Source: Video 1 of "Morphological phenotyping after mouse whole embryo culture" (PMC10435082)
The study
A methods-focused review of how to assess mouse embryos at the bench with a stereomicroscope after whole embryo culture, typically 24 h in rat serum from embryonic day 8.5 to 9.5. It covers embryo health, stage, growth, axial rotation and neural tube closure.

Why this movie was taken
It illustrates the health check made at the end of culture. Embryos are viewed inside the intact yolk sac, one after another; printed text numbers each embryo (Embryo 1 in the first frame, Embryo 6 in the last) and gives the authors' assessment. The paper's scale for yolk sac circulation is +++ (vigorous, continuous), ++ (extensive but stopping between heartbeats), + (patchy, few blood cells moving) and - (none). No fluorescent marker is mentioned; the view appears to be transmitted light. Strain, genotype, exact culture time, frame interval and scale are not stated for this movie. Many frames are repeats, so playback speed is uncertain.

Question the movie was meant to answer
How do heartbeat and yolk sac blood circulation compare between individual embryos, and what do they indicate about embryo health?

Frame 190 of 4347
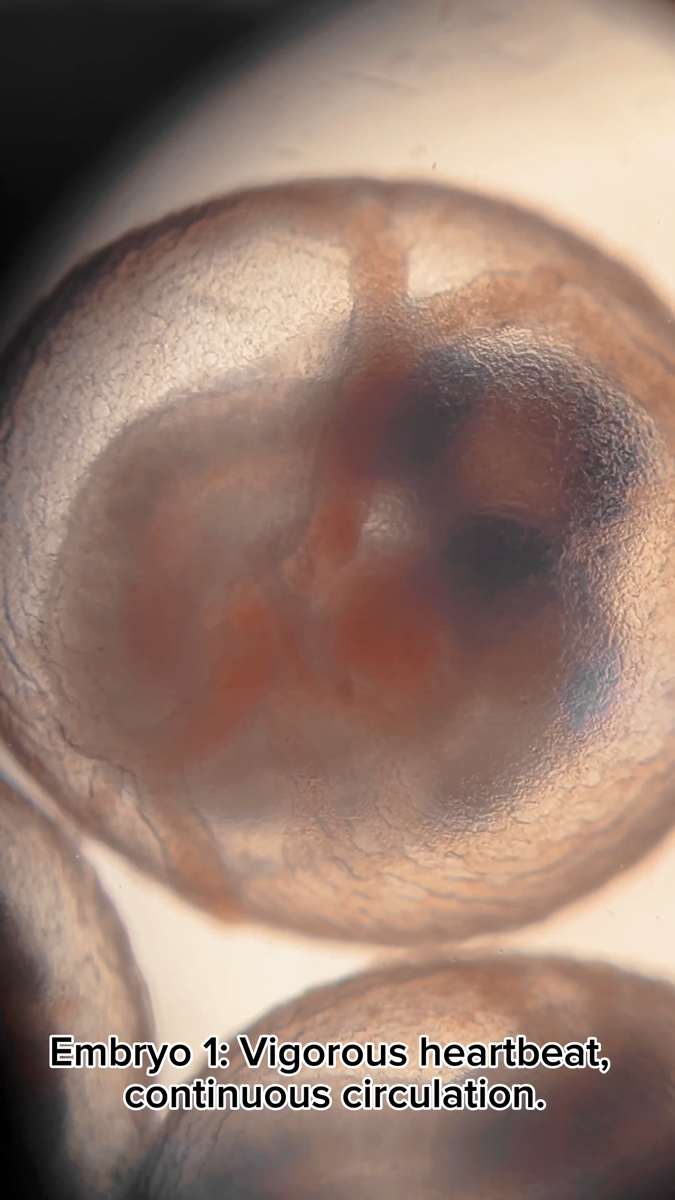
This is a mouse embryo at about the end of whole embryo culture, still curled inside its visceral yolk sac, which serves as its exchange organ before a placental circulation takes over. The sac's outer endoderm absorbs nutrients from the serum, and vessels in the mesoderm beneath it carry primitive red blood cells, which were born in the yolk sac's own blood islands. At this stage the heart is a looped tube. It normally drives blood through the aortae and vitelline artery into the yolk sac network, and vitelline veins return it. Flow in the sac therefore reads out pump strength, vessel continuity and blood supply together, and the movie will compare it between embryos.

Embryo 1 appears well perfused: haemoglobin gives natural contrast to a broad trunk vessel, probably vitelline, that branches across the sac, and to blood pooled inside the embryo, some of it probably in the heart. Wide vessels like these suggest the first capillary plexus has remodelled, which in other mouse studies requires blood flow. The sac is rounded and taut, so it is intact. A still frame cannot show beating or flow; the "vigorous heartbeat, continuous circulation" is the authors' assessment, corresponding to +++, and the coming frames must test it.

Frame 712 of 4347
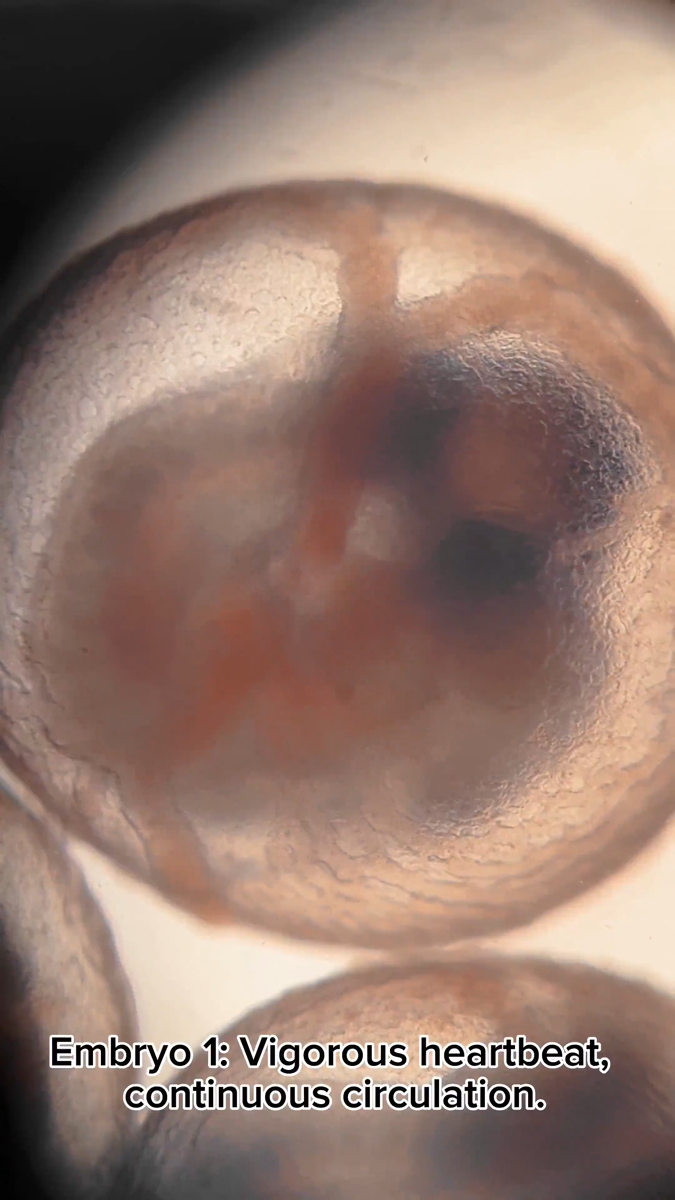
Embryo 1's heart beats steadily. The rounded blood pool in the middle of the embryo goes from full to full 13 times, about every 40 frames with hardly any variation, and has just emptied in the current frame, while the sac shifts only slightly. Haemoglobin contrast here tracks blood volume, so this strengthens the earlier guess that the pool is a heart chamber, probably the primitive ventricle. The segments fill in a fixed order: the pool pales abruptly, the blood-filled segment beside it fills as it empties and fades as it refills, and the channel leading from the pool toward the sac trunk is fullest together with the pool or just after it. That order fits blood passed along the looped tube, with the neighbouring segment probably upstream.

The large yolk sac vessels stay filled and keep nearly the same width, so the pump has a well-filled circuit to work on. Stationary blood would look the same, however, and individual cells cannot be followed. The regular, full-sized strokes support a vigorous heartbeat, while continuous flow remains the authors' assessment. The rate per minute stays unknown because playback speed is not stated.

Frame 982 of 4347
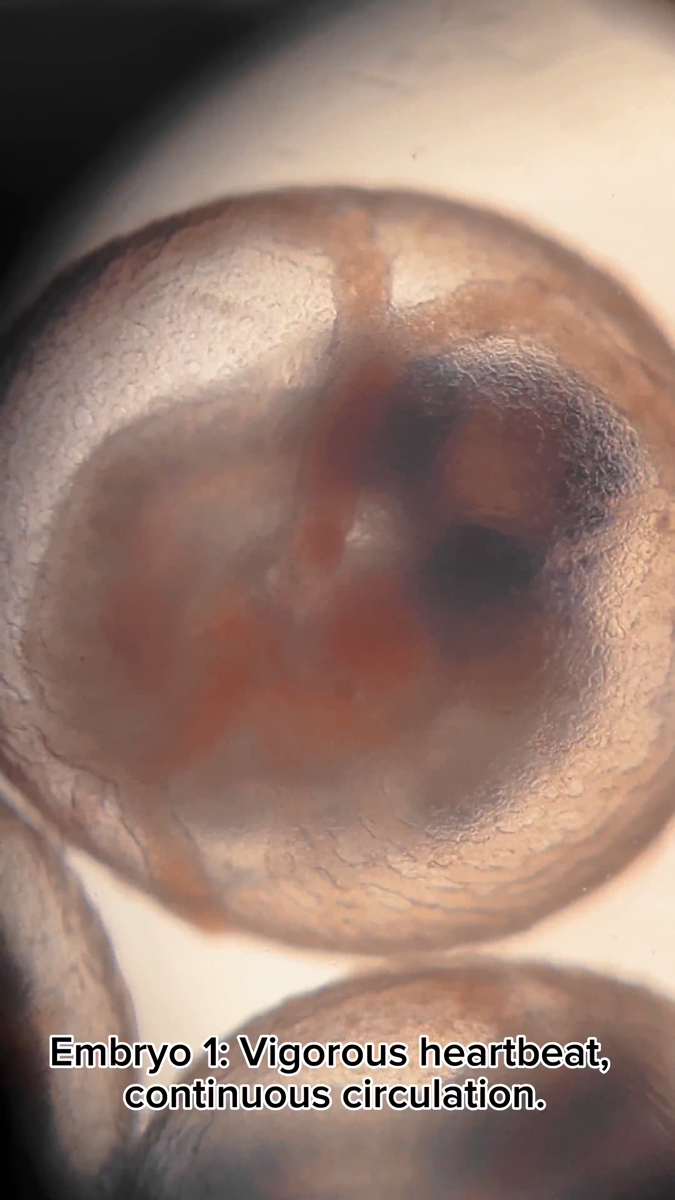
Embryo 1's heart keeps the same pace: the central chamber empties seven more times, still about 40 frames apart, and is refilling and nearly full in the current frame. The neighbouring blood-filled segment fades each time the chamber fills and brightens with blood as it empties. That opposite phase, repeated beat after beat, fits blood passing from one part of the looped tube to the next and rules out a static clot or leak.

Filling requires the cardiomyocytes to relax, as calcium is cleared from their cytoplasm, and blood to arrive from upstream. At this stage there are no mature valves; in other embryonic hearts, cardiac jelly and swelling cushions limit backflow. Each stroke is a quick emptying followed by a slower refill, and the chamber returns to a similar fullness, so venous return is probably keeping up with output. The yolk sac trunks again stay filled without visible width change, so the flow within them is still unproven here.

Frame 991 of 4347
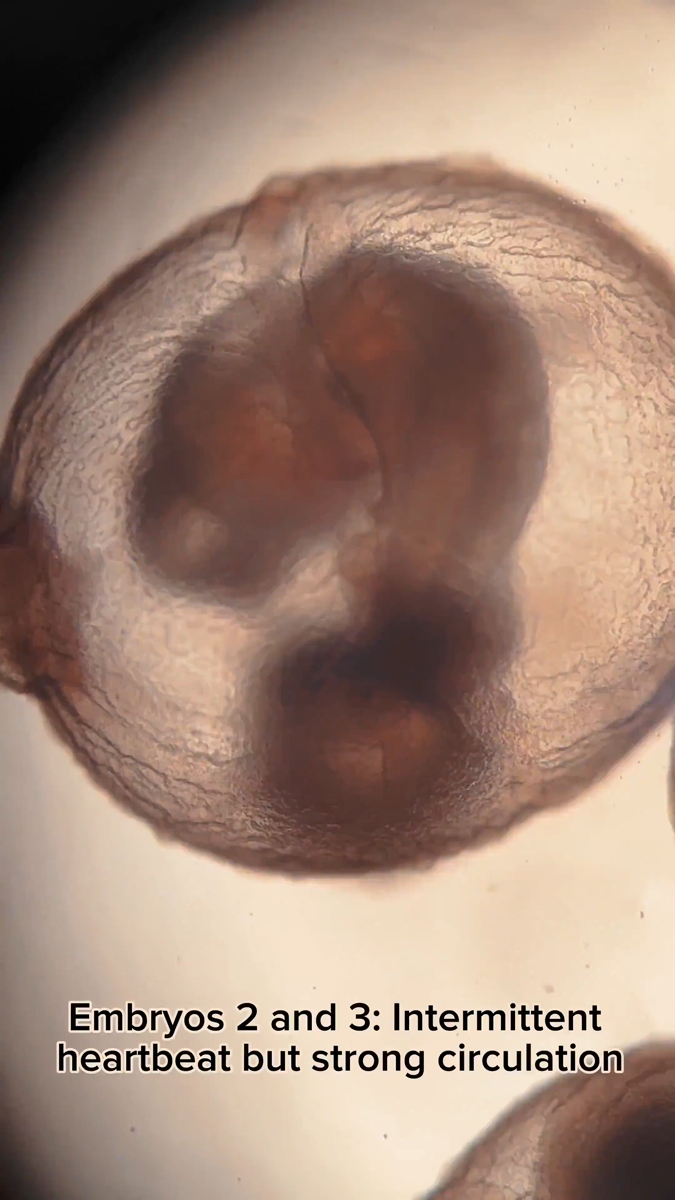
The movie has cut to a different embryo, labelled only as "Embryos 2 and 3", so the differences from embryo 1 are between individuals and not changes over time. This embryo also holds abundant primitive red blood cells: haemoglobin marks blood-rich regions within its curled body. Its sac is intact but finely wrinkled, with less conspicuous trunk vessels than embryo 1's. That could mean less distension or a less remodelled plexus, but viewing angle could also explain it. The thin dark line across the embryo may be a sac vessel or a fold.

The authors report an intermittent heartbeat with strong circulation, which this interval cannot test. Flow at this scale has little inertia, so it should fade quickly between beats. Strong flow would therefore require each contraction to move a substantial volume, perhaps helped by vessel recoil. The pauses might come from immature pacemaker cells at the heart's inflow or from cooling on the stage, and need not mean pump failure.

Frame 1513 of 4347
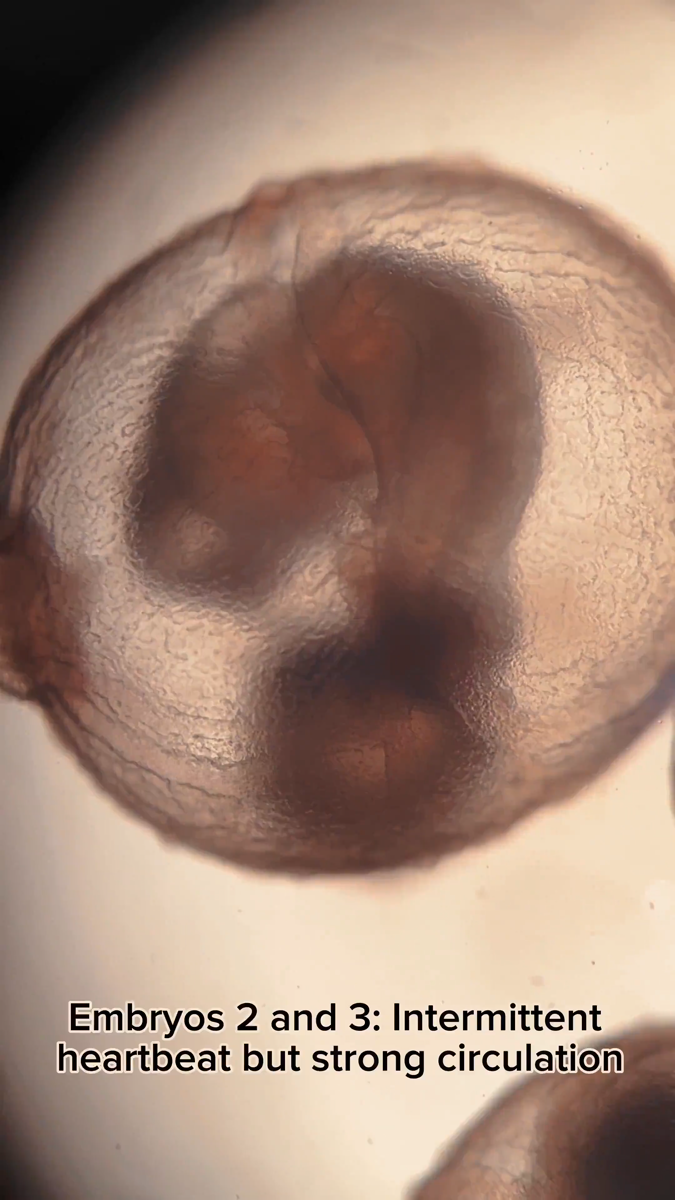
This embryo's heart beats slowly, with long filled rests. Three times, about 190 frames apart, the lobe to one side of the thin dark line loses its haemoglobin contrast, stays pale for some 50 frames, refills quickly and then holds its blood until the next beat. The chamber is full again in the current frame. If playback speed is the same as before, each beat takes nearly five times as long as in embryo 1. The rest of the embryo stays nearly unchanged, so blood leaving and re-entering a chamber explains this better than movement or lighting.

Each beat starts at one end of the lobe, which draws inward a few frames before the main chamber pales. That order fits excitation spreading from the inflow toward the ventricle. The spacing is regular, so the authors' "intermittent" seems to describe long pauses more than dropped beats; slow pacemaker cells or cooling could lengthen them. The chamber relaxes and refills fully each time, so venous return is sufficient. Strong circulation remains untested, because no blood cells can be followed in the sac vessels. The sac shows no collapse or leakage.

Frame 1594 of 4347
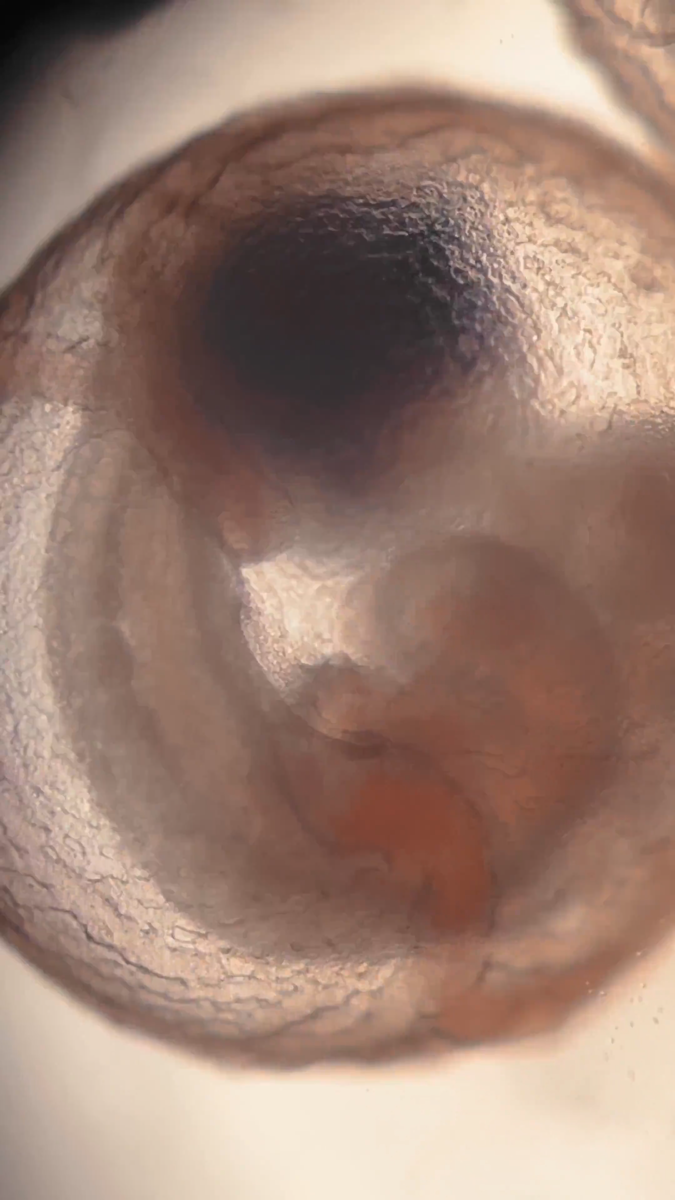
Embryo 2's heart rests filled for most of this interval and begins its next beat just before the view moves on: the end of the lobe that led the earlier beats draws inward again, about 200 frames after it last did, while the main chamber has not yet clearly paled. The return of the same first movement on schedule supports a slow but orderly rhythm.

The movie then cuts to another embryo, uncaptioned in this frame, perhaps embryo 3. Its yolk sac circuit is well supplied with blood: primitive red cells fill a broad vessel that curves away from the body and continues into the sac wall. This is probably a vitelline vessel, but whether artery or vein cannot be told without flow direction. Such a wide, unbroken channel implies earlier flow-dependent remodelling and offers little resistance, so even a slow heart could move much blood per beat. The long pale band is probably the trunk, with neural tube and flanking mesoderm, and the dense mass at the sac's edge is probably the ectoplacental cone. Beating and flow remain untested here.

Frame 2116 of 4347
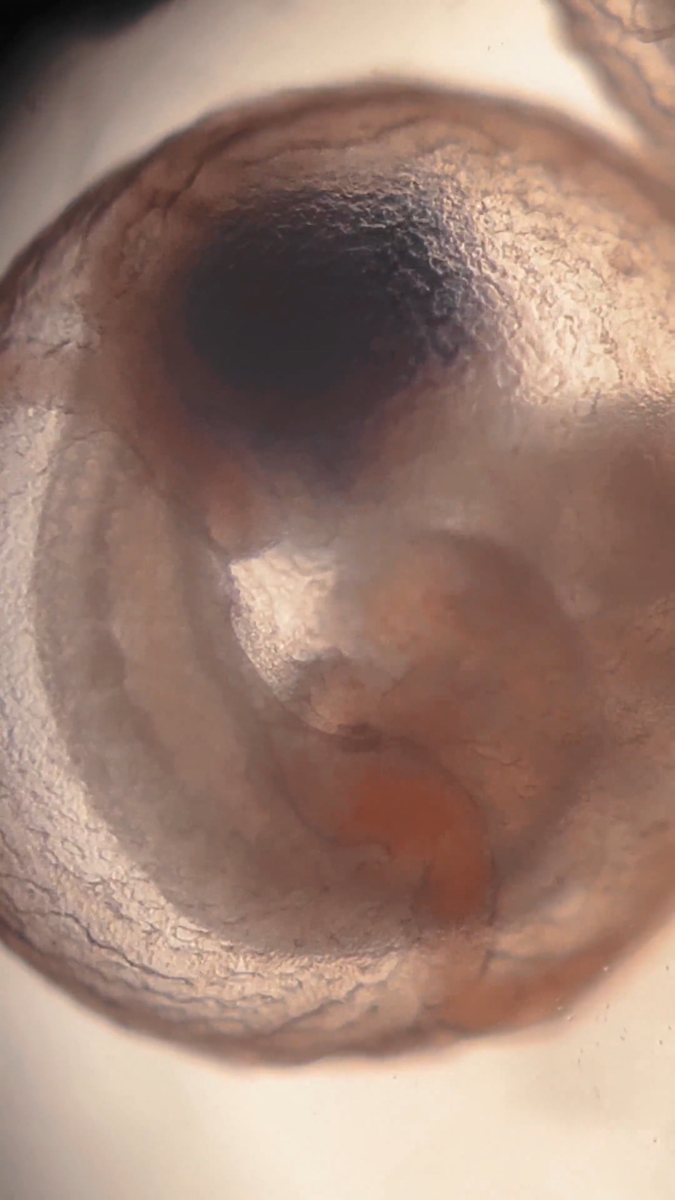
This embryo's heart beats, but unevenly. The rounded lobe beside the broad vessel fills with blood early in the interval and then empties three times, with a fourth emptying under way in the current frame. Successive beats start about 90, 160 and 170 frames apart. The second comes before the lobe has refilled more than partly, so it probably ejects less; longer, fully filled rests follow. Such uneven spacing supports the "intermittent" beat the authors report for embryos 2 and 3, and could reflect an immature or cooled pacemaker region. The trunk and the dense, probable ectoplacental cone shift only slightly together, so blood entering and leaving a chamber explains the change better than drift.

The broad vessel stays densely filled next to the heart whether the lobe is full or empty. That would suit a vitelline vein feeding the heart's inflow and acting as a reservoir, but an artery remains possible without flow direction. Strong circulation remains the authors' reading, because no blood cells can be followed along the vessel.

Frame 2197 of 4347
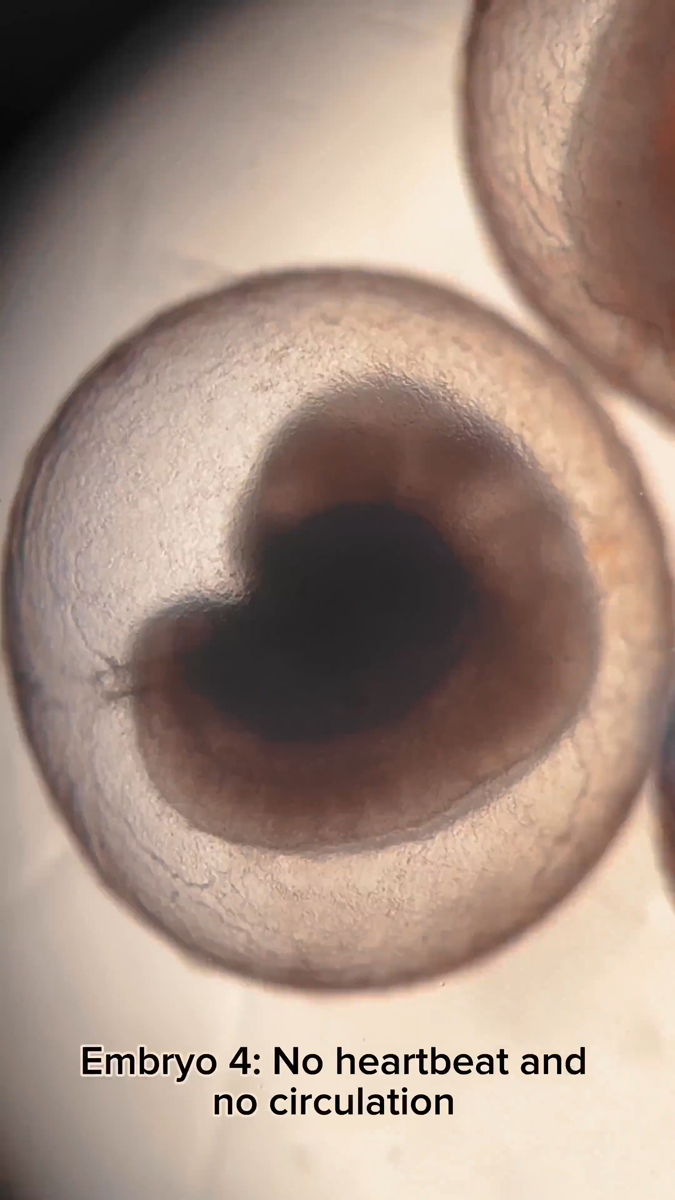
The preceding embryo's heart probably completes another cycle before the cut: the lobe near the broad vessel loses its remaining haemoglobin contrast, stays pale for several views, then reddens again from one side. The vessel beside it stays filled, so venous return still seems to refill the chamber.

Embryo 4 is a different individual, with a probable failed circulation. Its sac wall is nearly colourless, without the blood-filled trunks seen earlier, and its body is compact and opaque, with no distinct red heart pool. Either few primitive red cells formed or they never spread from the blood islands; without a working pump the plexus would also lack the flow that drives remodelling. The opacity may reflect dying tissue, but the very dark centre may be the ectoplacental cone overlapping the body. The sac remains round, so its wall can hold fluid even if the embryo is failing. "No heartbeat and no circulation" (-) is the authors' reading, not yet testable from one view.

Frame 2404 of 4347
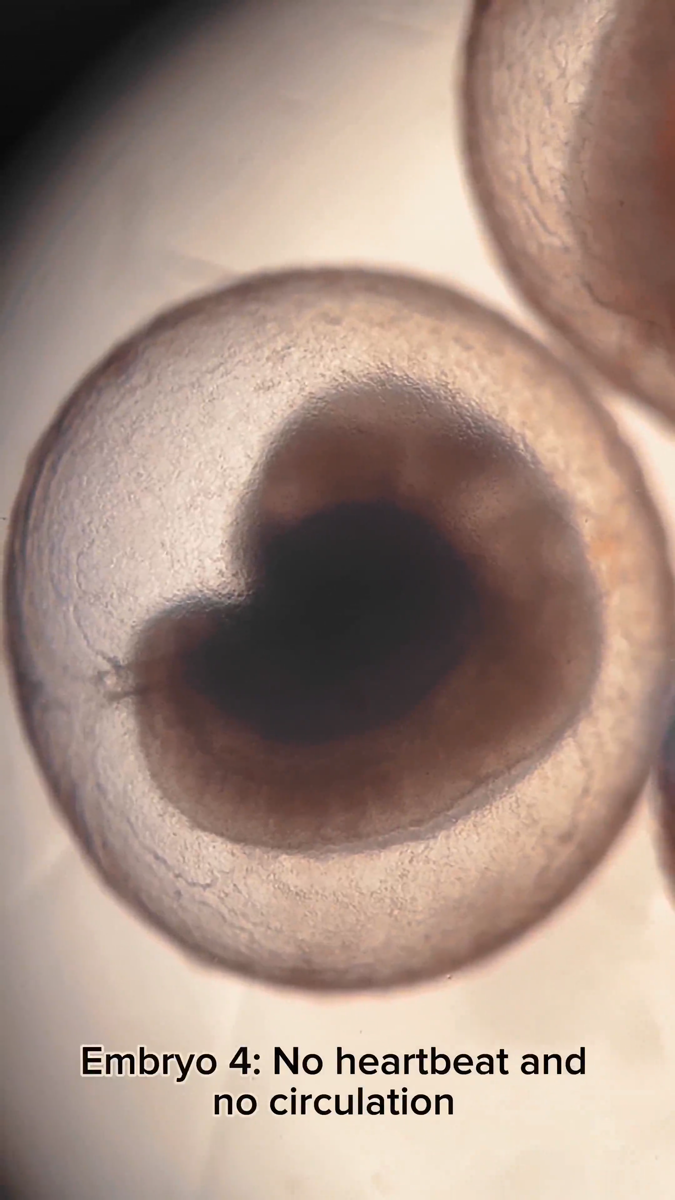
Embryo 4 shows no sign of pumping. No part of its body pales, darkens or changes outline, and no blood-filled channel appears in the sac wall. In the earlier embryos a heart chamber visibly emptied or refilled within similar or shorter stretches of the movie, so this stillness supports the authors' "-" score. A weak beat hidden behind the opaque centre, or falling between the views, cannot be excluded.

A faint warm patch at one edge of the sac may be primitive red cells left in the blood islands, though it could be the neighbouring embryo showing through. In other studies, mouse embryos without a heartbeat still form a capillary plexus but do not remodel it into trunk vessels, which would fit this sac. Diffusion and endoderm uptake can sustain a small embryo for a while. The sac stays round, so its wall still holds fluid. Whether the heart failed first or stopped because the whole embryo was dying is unresolved.

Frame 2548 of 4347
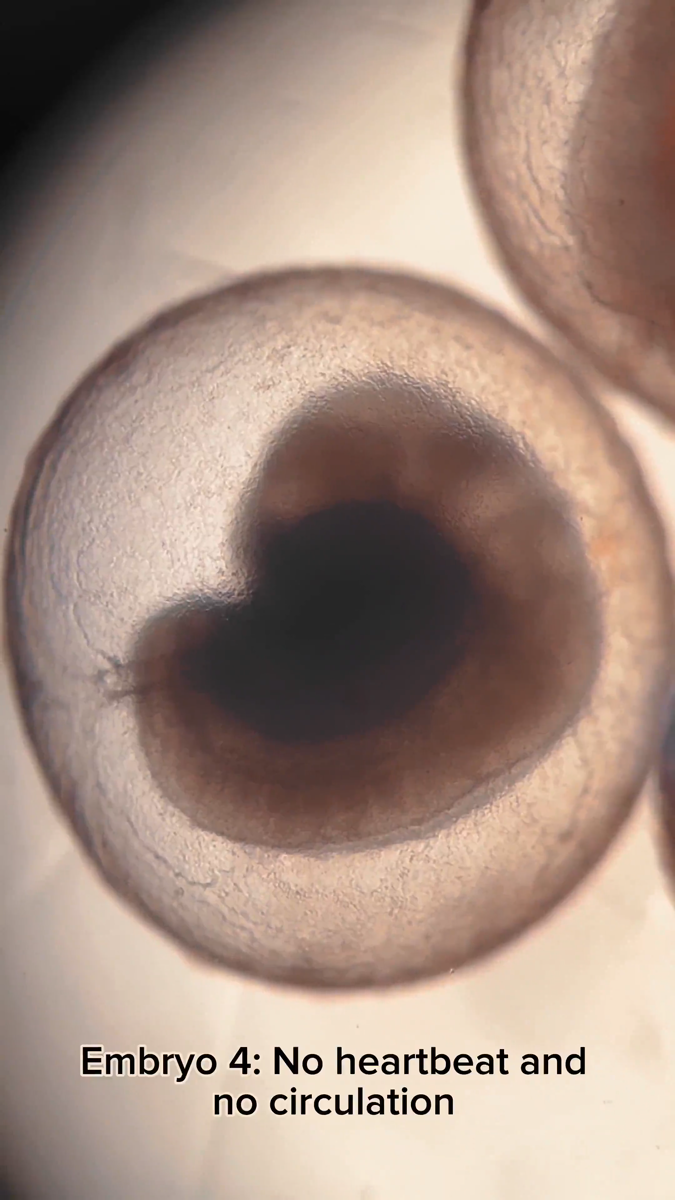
Embryo 4 remains without any visible pumping: its body keeps the same outline and tone throughout, with no region filling or emptying, and no blood-filled channel appears in the sac. This second quiet stretch makes a slow or intermittent beat, like the one reported for embryos 2 and 3, less likely. It strengthens the authors' "-" score, although a faint twitch behind the opaque centre could still be missed.

The small warm patch in the sac wall stays in place and lies clear of the visible contact with the neighbouring embryo, so it is more likely this sac's own primitive red cells than the neighbour showing through. If so, some blood formed but is not being carried away, which would fit arrest of circulation rather than complete absence of blood formation. The sac holds its round shape, so an intact sac alone is a poor guide to the health of the embryo inside.

